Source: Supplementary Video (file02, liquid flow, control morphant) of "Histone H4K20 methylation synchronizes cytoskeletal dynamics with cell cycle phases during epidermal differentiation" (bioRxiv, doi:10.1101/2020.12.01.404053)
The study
The authors use antisense morpholinos in Xenopus embryos to block the histone methyltransferases SUV4-20H1 and SUV4-20H2, which convert H4K20 monomethylation to di- and trimethylation, and examine the larval epidermis, which contains multiciliated cells with motile cilia.

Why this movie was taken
It is the control in a liquid flow test. An aqueous dye is ejected close to the surface of an embryo and its movement in the surrounding liquid is watched. By its file name, the tadpole tested received control morpholino. It is a single colour view on a blue background, with black bars at both sides. Two embryos are in view, one above the other, unlabelled; the paper does not say which is the control or why both are present. No fluorescent marker is described; the dye is the only stated tracer, and its colour is not given. Exact stage, species of Xenopus, frame interval and scale are not given for this movie.

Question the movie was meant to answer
How does dye released near the surface of a control-morpholino tadpole behave over time?

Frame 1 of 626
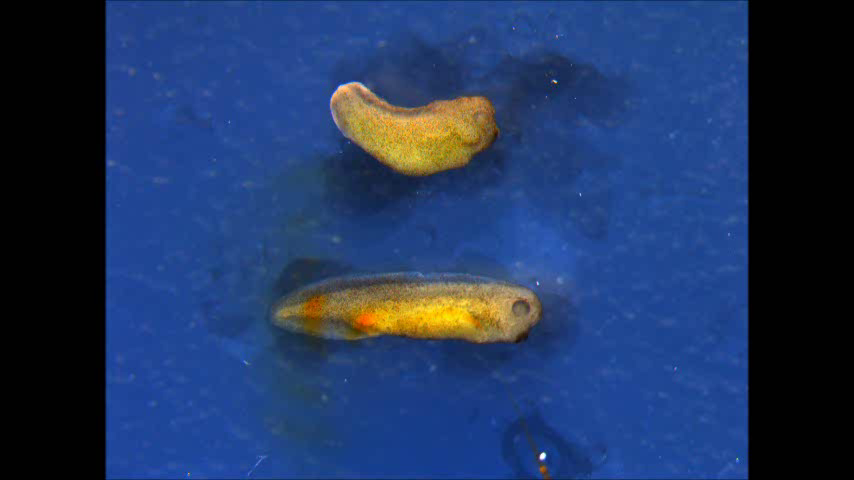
The system is the ciliated skin of a Xenopus tadpole. Multiciliated cells are scattered among mucus-secreting and other epidermal cells, and in normal Xenopus larvae each carries many motile cilia whose beats are aligned across the skin. Together they drive water along the body, from head to tail in X. tropicalis (PMC9988884), clearing the surface and renewing the water next to it. Blocking SUV4-20H1/H2 tests whether H4K20 di- and trimethylation is needed for this epithelium to work; control morpholino should leave it intact. Individual cilia cannot be resolved here, so dye movement is the readout.

The lower embryo has a straight trunk, an eye, a dark cement gland under the head and a finned tail. The upper one is shorter, bent toward its back and lacks a distinct eye, so its development is probably disturbed or delayed, though its treatment is not stated. The lower is therefore the likelier control.

A dye-filled pipette lies on the belly side of the lower embryo, and its fine tip probably ends near the flank behind the head, where a faint thread of dye starts. The thread runs along the flank to the vent, rising toward the back and then sinking toward the belly. Larger patches near the vent and over the tail base, with a haze across the tail, are probably dye from earlier releases. That would fit tailward transport, but one frame cannot show flow, and the dye could have been placed there.

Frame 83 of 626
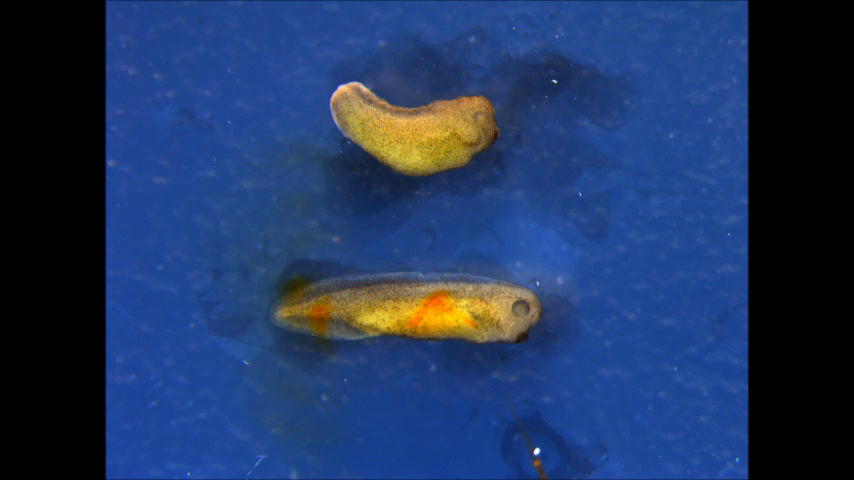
The skin of the lower embryo is driving water from head to tail. A new pulse of dye appears on the flank behind the eye, first climbs toward the back, then spreads tailward as a wedge whose front reaches mid-trunk. The embryo itself stays still, so swimming is not the cause. The ejection jet may add to the first rise, but the faint thread leaking from the same point rises toward the back even before the pulse is released, so steady flow probably turns that way too. The older patches keep moving far from the pipette: the one near the vent shifts onto the tail base, and the one ahead of it slides over the dorsal fin and off the tail. This now supports the earlier guess of tailward transport, probably of separate pulses, and fits aligned cilia on many multiciliated cells.

The older dye moves quickly off the trunk and then slows over the tail. The tail may drive weaker flow, or the dye may have lifted out of the fast layer beside the cilia. The haze beyond the tail barely shifts, suggesting that strong flow stays close to the skin. No dye reaches the upper embryo's skin, so its flow is untested.

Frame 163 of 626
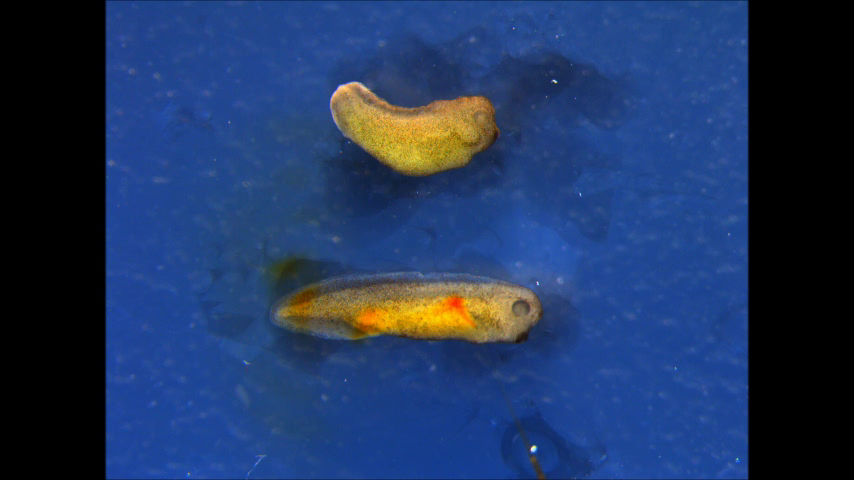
The lower embryo's skin keeps carrying dye tailward, and a second pulse now repeats the route of the first. The wedge seen earlier at mid-trunk leaves the upper flank, moves back and toward the belly, and narrows into a patch near the vent, where older dye sat at the start. A fresh pulse then appears behind the head and again climbs before turning tailward. As it is released, a speck in open water below the tail leaps about a fifth of the embryo's length, while the mid-trunk dye keeps its even pace. The release therefore jolts the open water but not the layer carrying the dye. This separation and the repeated route point to a steady flow made at the skin, where aligned cilia probably set the tailward and bellyward path.

The patch at the tail base advances much less than the flank dye and tilts toward the dorsal fin, while the oldest dye lifts farther off the fin and thins. This supports slower transport over the tail, but still does not separate weaker ciliary drive from dye leaving the fast layer. The upper embryo's skin remains untested.

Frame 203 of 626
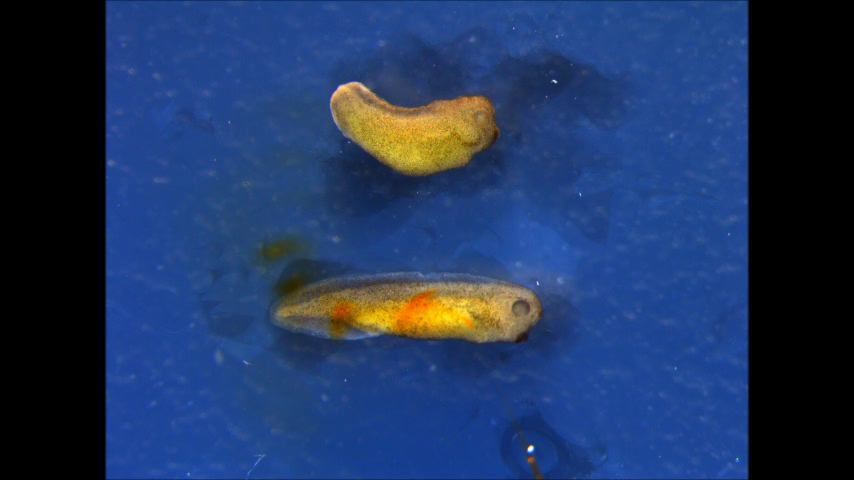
The lower embryo's skin keeps all the dye pulses moving tailward together, with no new release visible on its flank. The flank pulse holds an even pace, about 5% of body length every 14 frames. A speck in open water beyond the tail instead slows over the same interval, as a disturbance left by the last release should. Continuous drive by beating cilia is therefore the better explanation for the dye. The newest pulse reaches mid-trunk, and its low flank part now runs ahead of the dye nearer the back, probably because near-skin flow is faster there or turns bellyward. The limb pointing back toward the head remains as a thin thread from the release point.

The pulse from the vent crosses onto the tail base as a band hanging over the ventral fin, having moved less than the flank dye. The pulse ahead of it slides over the dorsal fin and off the body, along the route of its predecessor, so the path over the tail repeats too. Flow there veers toward the back, unlike on the trunk, perhaps because flows from both sides merge near the tail. The upper embryo's skin remains untested.

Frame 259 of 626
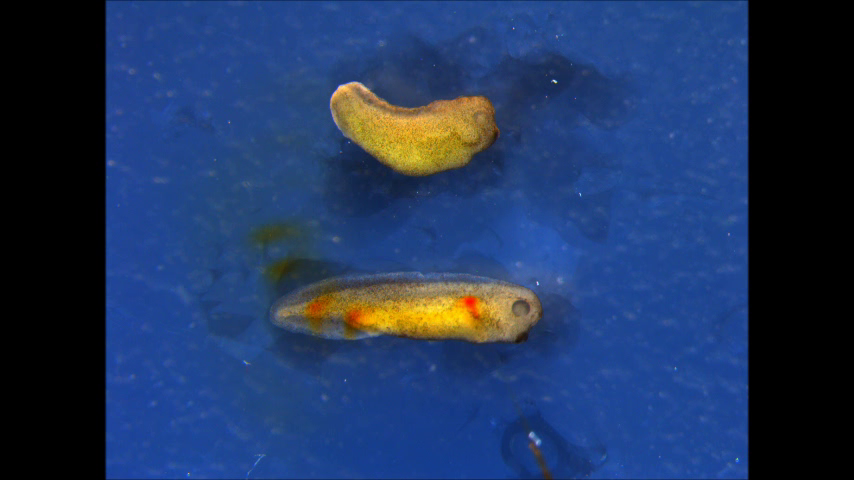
The lower embryo's skin now runs a third round of the same cycle. The mid-trunk pulse slides toward the belly as it moves back, its upper part leaving the flank, and gathers into a compact patch at the vent. A fresh pulse then appears behind the eye and begins to climb. Its release again jolts a speck in open water beyond the tail, which moves about five times as far as in the step before, while the trunk and tail-base dye do not change pace. The near-skin current is thus independent of the ejection. Dye in this path does not simply spread: flow probably converges at the trunk-tail junction, though dye turning toward the viewer could look similar.

Because the pulses follow one another, they map speed along the body. Over this interval the trunk pulse travels more than twice as far as the tail-base band, and the two clouds already off the dorsal fin only creep away from the back while blurring. The closer spacing of pulses toward the tail therefore fits steady slowing. Strong drive by trunk multiciliated cells, with weaker drive or lifted dye over the tail, remains the likeliest explanation. No dye reaches the upper embryo's skin.

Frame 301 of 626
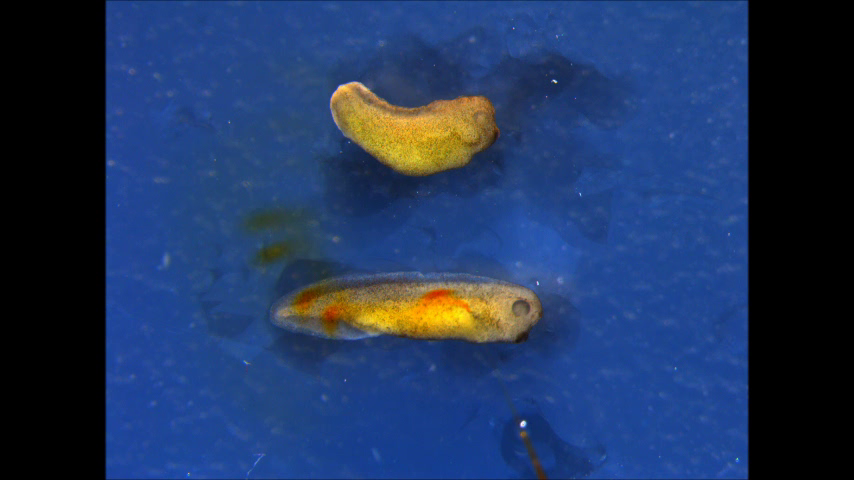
The lower embryo's skin stretches the third pulse as it carries it tailward. The compact patch behind the head becomes a wedge: its upper front runs toward mid-trunk while its lower limb stays joined to the release point. That limb is probably fed by dye still leaking from the pipette, because a thread starts there between releases too, so the wedge alone does not prove different speeds across the flank. The release point also shifts toward the back as the pipette is advanced, so the new pulse starts closer to the back than the first two, and it still turns tailward.

Downstream, the vent patch crosses onto the tail base and still trails over the ventral fin, while the band ahead creeps and tilts toward the dorsal fin. The nearer shed cloud now separates from the fin edge. Each pulse is taking its predecessor's place, supporting sustained ciliary drive. The upper embryo remains untested.

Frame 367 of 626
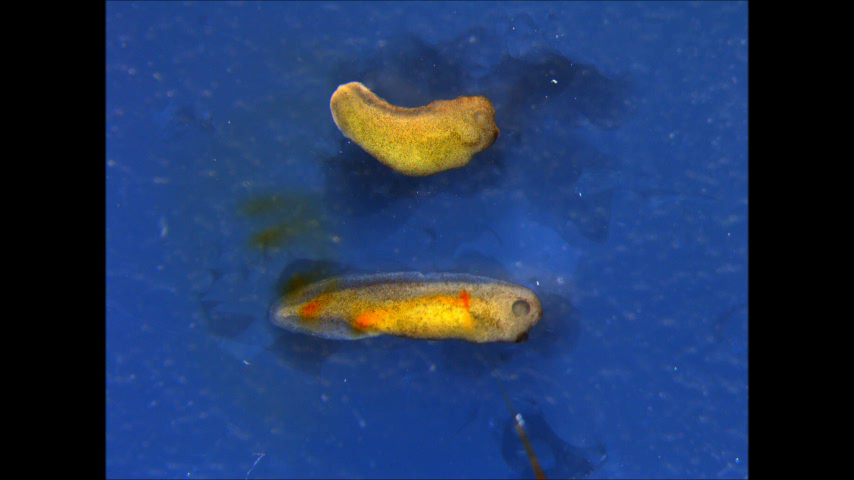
The lower embryo's skin completes a third head-to-tail delivery, and a fourth pulse begins. The leading part of the mid-trunk dye turns bellyward and gathers near the vent, while the rest thins into a trailing streak along the flank. Most of the flank clears behind the pulse, as expected if aligned cilia keep replacing the water next to the skin. A thin thread remains, anchored at the release point: it climbs toward the back and then bends tailward. Such a line can persist in moving water only if dye keeps leaking, so it probably traces the steady path without any ejection. The pipette shifts slightly toward the embryo as a narrow new streak appears behind the head, so the pulsing reflects repeated releases, with steady ciliary flow between them.

Over the tail, the hanging band draws up from the ventral fin into an oblique patch, and the one ahead crosses the dorsal fin, supporting a backward-veering path there. The trunk dye again travels roughly three times as far as the tail patch, while the shed clouds only creep away and fade. Weaker tail drive and lifted dye remain unseparated, and the upper embryo's skin is still untested.

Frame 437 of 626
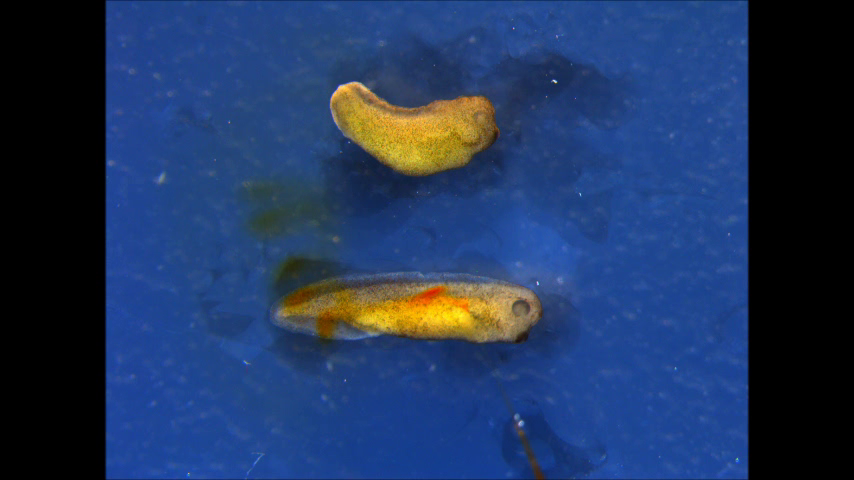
The lower embryo's skin is now accelerating the fourth pulse along its flank, which is hard to explain by the ejection jet. The dye first gathers into a compact patch high behind the head, where it keeps building until about frame 405 and barely moves, so part of this pause is continued release, now from a point nearer the back. It then stretches into an oblique streak whose front runs toward mid-trunk faster and faster, while a lower limb trails toward the release point. A jet should fade with time and distance, so the water is probably gaining speed as it passes over row after row of beating multiciliated cells, or the dye has moved from slower water near the back into the faster layer over the flank. The release also makes specks in open water around the tail jump by about 20 pixels and then slow, while the dye at the vent shows no jump.

The third pulse shows the opposite at the other end of the trunk. It leaves the vent, crosses onto the tail base and slows there, hanging over the ventral fin. Slowing within a single pulse supports a real change at the trunk-tail boundary. Farther back, the older patch stretches along the dorsal edge of the tail, and the shed clouds only creep away and fade. The upper embryo's skin is still untested.

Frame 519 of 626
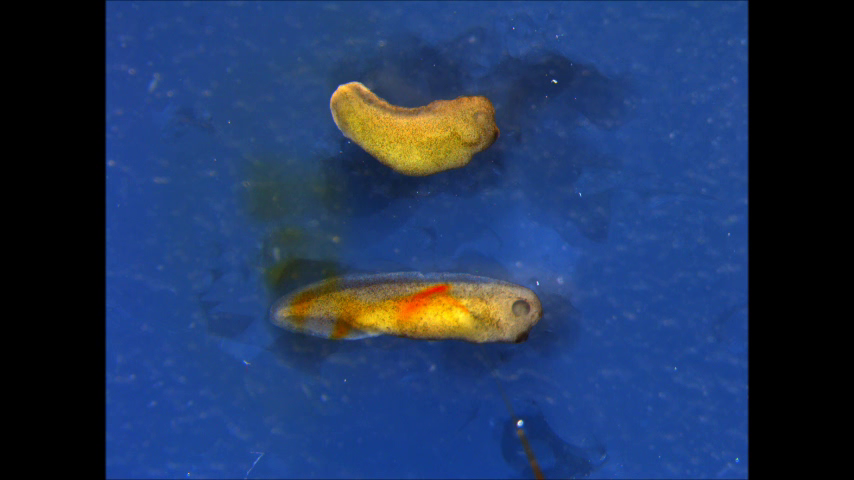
The lower embryo's skin delivers the fourth pulse while a fifth begins. The mid-trunk dye turns bellyward, gathers near the vent and reaches the tail base. Fresh dye forms a compact patch high behind the head from about frame 449, builds until about frame 487, then stretches into an oblique streak with its front heading tailward, as the fourth pulse did. This repeat supports a flow pattern set by aligned multiciliated cells rather than by each ejection.

Over the tail, the hanging band draws up toward the back, and the patch ahead of it crosses the dorsal fin and leaves the body. A pale particle, probably the same one throughout, rises from below the ventral fin and reappears above the dorsal fin. It leaps across the tail at about frames 469 to 499, when a second speck far beyond the tail leaps too, while the dye over the tail does not. The particle therefore probably rode a brief surge of open water set off by the release, and says little about ciliary flow. It does suggest that the tail dye lies in a layer the surge hardly reaches, close to the skin. The shed clouds spread and fade; the upper embryo remains untested.

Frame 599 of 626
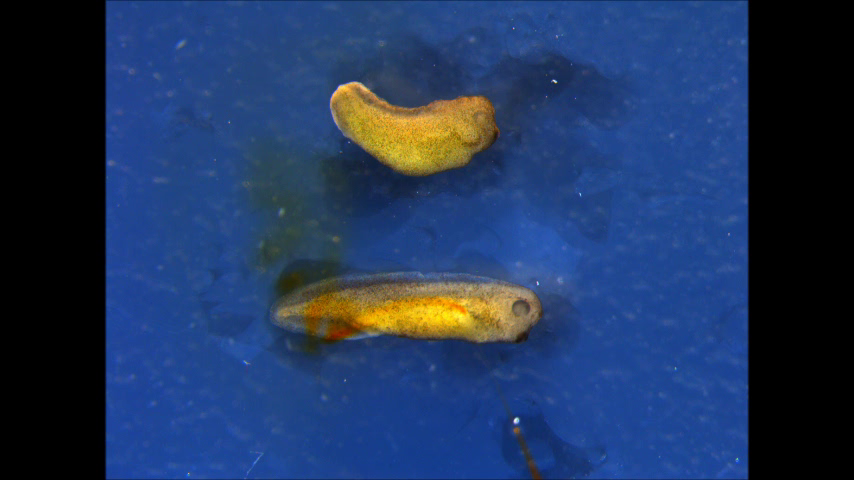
The lower embryo's skin completes its fifth delivery and clears most of the flank behind it, with no fresh pulse yet visible behind the head. The low part of the oblique mid-trunk streak takes the lead, turns bellyward and gathers near the vent, while its upper part thins to a faint trail that merges with the thread leaking from the release point. This repeats the earlier lead of low flank dye, again fitting cilia-driven flow that is tailward and bellyward on the lower flank. The pulse front slows as it nears the vent, so the slowing starts at the end of the trunk.

Over the tail base, the preceding pulse moves less than half as far and is drawn out into a band from the ventral fin toward the back. Water at different heights probably moves in different directions there. The patch ahead crosses the dorsal fin and leaves the body. Beyond it, the pale particle still drifts away from the back faster than the shed dye, but its pace about halves during the interval. A speck much farther from the embryo drifts about as far. This fits open water coasting to rest after the last release, so it does not measure how ciliary flow falls with distance from the skin. The upper embryo remains untested.

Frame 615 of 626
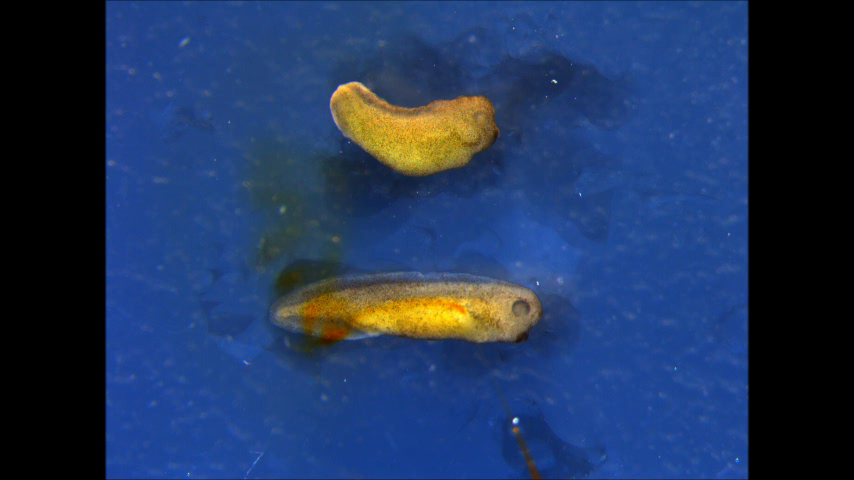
The lower embryo's skin is still feeding the fifth pulse onto the tail base, but only slowly. The patch near the vent shifts slightly tailward over the root of the ventral fin, and its trailing limb along the lower flank shortens as the last dye catches up. Fast trunk flow probably empties into slower water here, so dye gathers instead of streaming on. The flank has no fresh pulse to measure its speed, but a faint thread still runs from behind the head, over the upper flank and down to the vent. Leaking dye is probably still drawn along the same route, which fits ciliary flow that continues without any release.

The band ahead also inches tailward, its lower end moving and fading over the ventral fin, and the dye beyond the dorsal fin thins in place. The pale particle creeps a little farther from the back and is still slowing, while the nearby shed dye barely shifts, as expected when open water settles after a release. Weak tail drive and lifted dye remain unseparated, and the upper embryo's skin ends this interval untested.

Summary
Multiciliated cells in tadpole skin each carry many motile cilia. When these beat in an aligned way, they push water along the body, clearing the surface and renewing the water beside it. The cilia are not resolved here, so dye reports their work. The frame interval is unknown, so times are frame numbers.

The lower embryo stays still while dye moves from head to tail. Older dye already lies near its vent and tail base at frame 1. Five pulses then appear behind its head, at about frames 29, 123, 245, 367 and 449. The first four repeat one route: toward the back, tailward along the flank, bellyward to the vent, then slowly over the tail base. A faint thread of leaking dye traces the trunk part of this route between releases. Earlier dye crosses the dorsal fin and leaves the body (frames 203 and 301). The fifth pulse reaches the vent by frame 599 and edges onto the tail base by 615, leaving only the thread on the flank. Sustained ciliary beating is the likeliest motor. The upper embryo's skin is never tested here.

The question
Dye released near the lower embryo's skin is carried tailward along the trunk at about 5% of body length per 14 frames, turns bellyward, gathers near the vent, slows over the tail and is shed past the dorsal fin, where it lingers and fades. Frames 203, 301, 519 and 615 show successive stages. Most releases visibly jolt specks in the open water, but the dye already on the skin does not change pace, so chance drift or the jet is an unlikely motor.

The movie answers clearly how dye moves over this embryo. The embryos are unlabelled, but in the companion film named for the double morphant the same bent embryo receives the dye, and successive releases pile up on its flank and spread only slowly. The straight one is therefore very probably the control. Ciliary beating is still inferred, although other work reports depleted cilia in embryos lacking both enzymes (PMC13057974).

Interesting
1. Dye pace falls by more than half where trunk meets tail (frames 203–301). Tail skin may have fewer or weaker multiciliated cells, or dye may lift out of the fast layer. The slowing is fairly certain, its cause is not. Tracking beads at known heights, filming cilia and counting multiciliated cells along the body would separate these.

2. Flow turns bellyward on the trunk but toward the back over the tail. Cilia may point differently there, or currents from both flanks may merge. Specks in open water also arc toward the back around the tail, jumping at most releases, so bulk motion started by the pipette may help carry away dye that has left the body. The path is fairly certain, its cause a guess. Basal body orientation could be mapped and compared with bead tracks made without a pipette.

3. The upper embryo, probably the double morphant, is short, bent and lacks a distinct eye. In other work, double knockdown on one side impaired the eye but not axial extension (PMC3561085), so its shape may reflect a stronger dose or general delay, which could itself reduce flow. This is a guess. Mosaic injection with a lineage tracer, H4K20me2/3 staining and stage-matched flow tests would separate these.

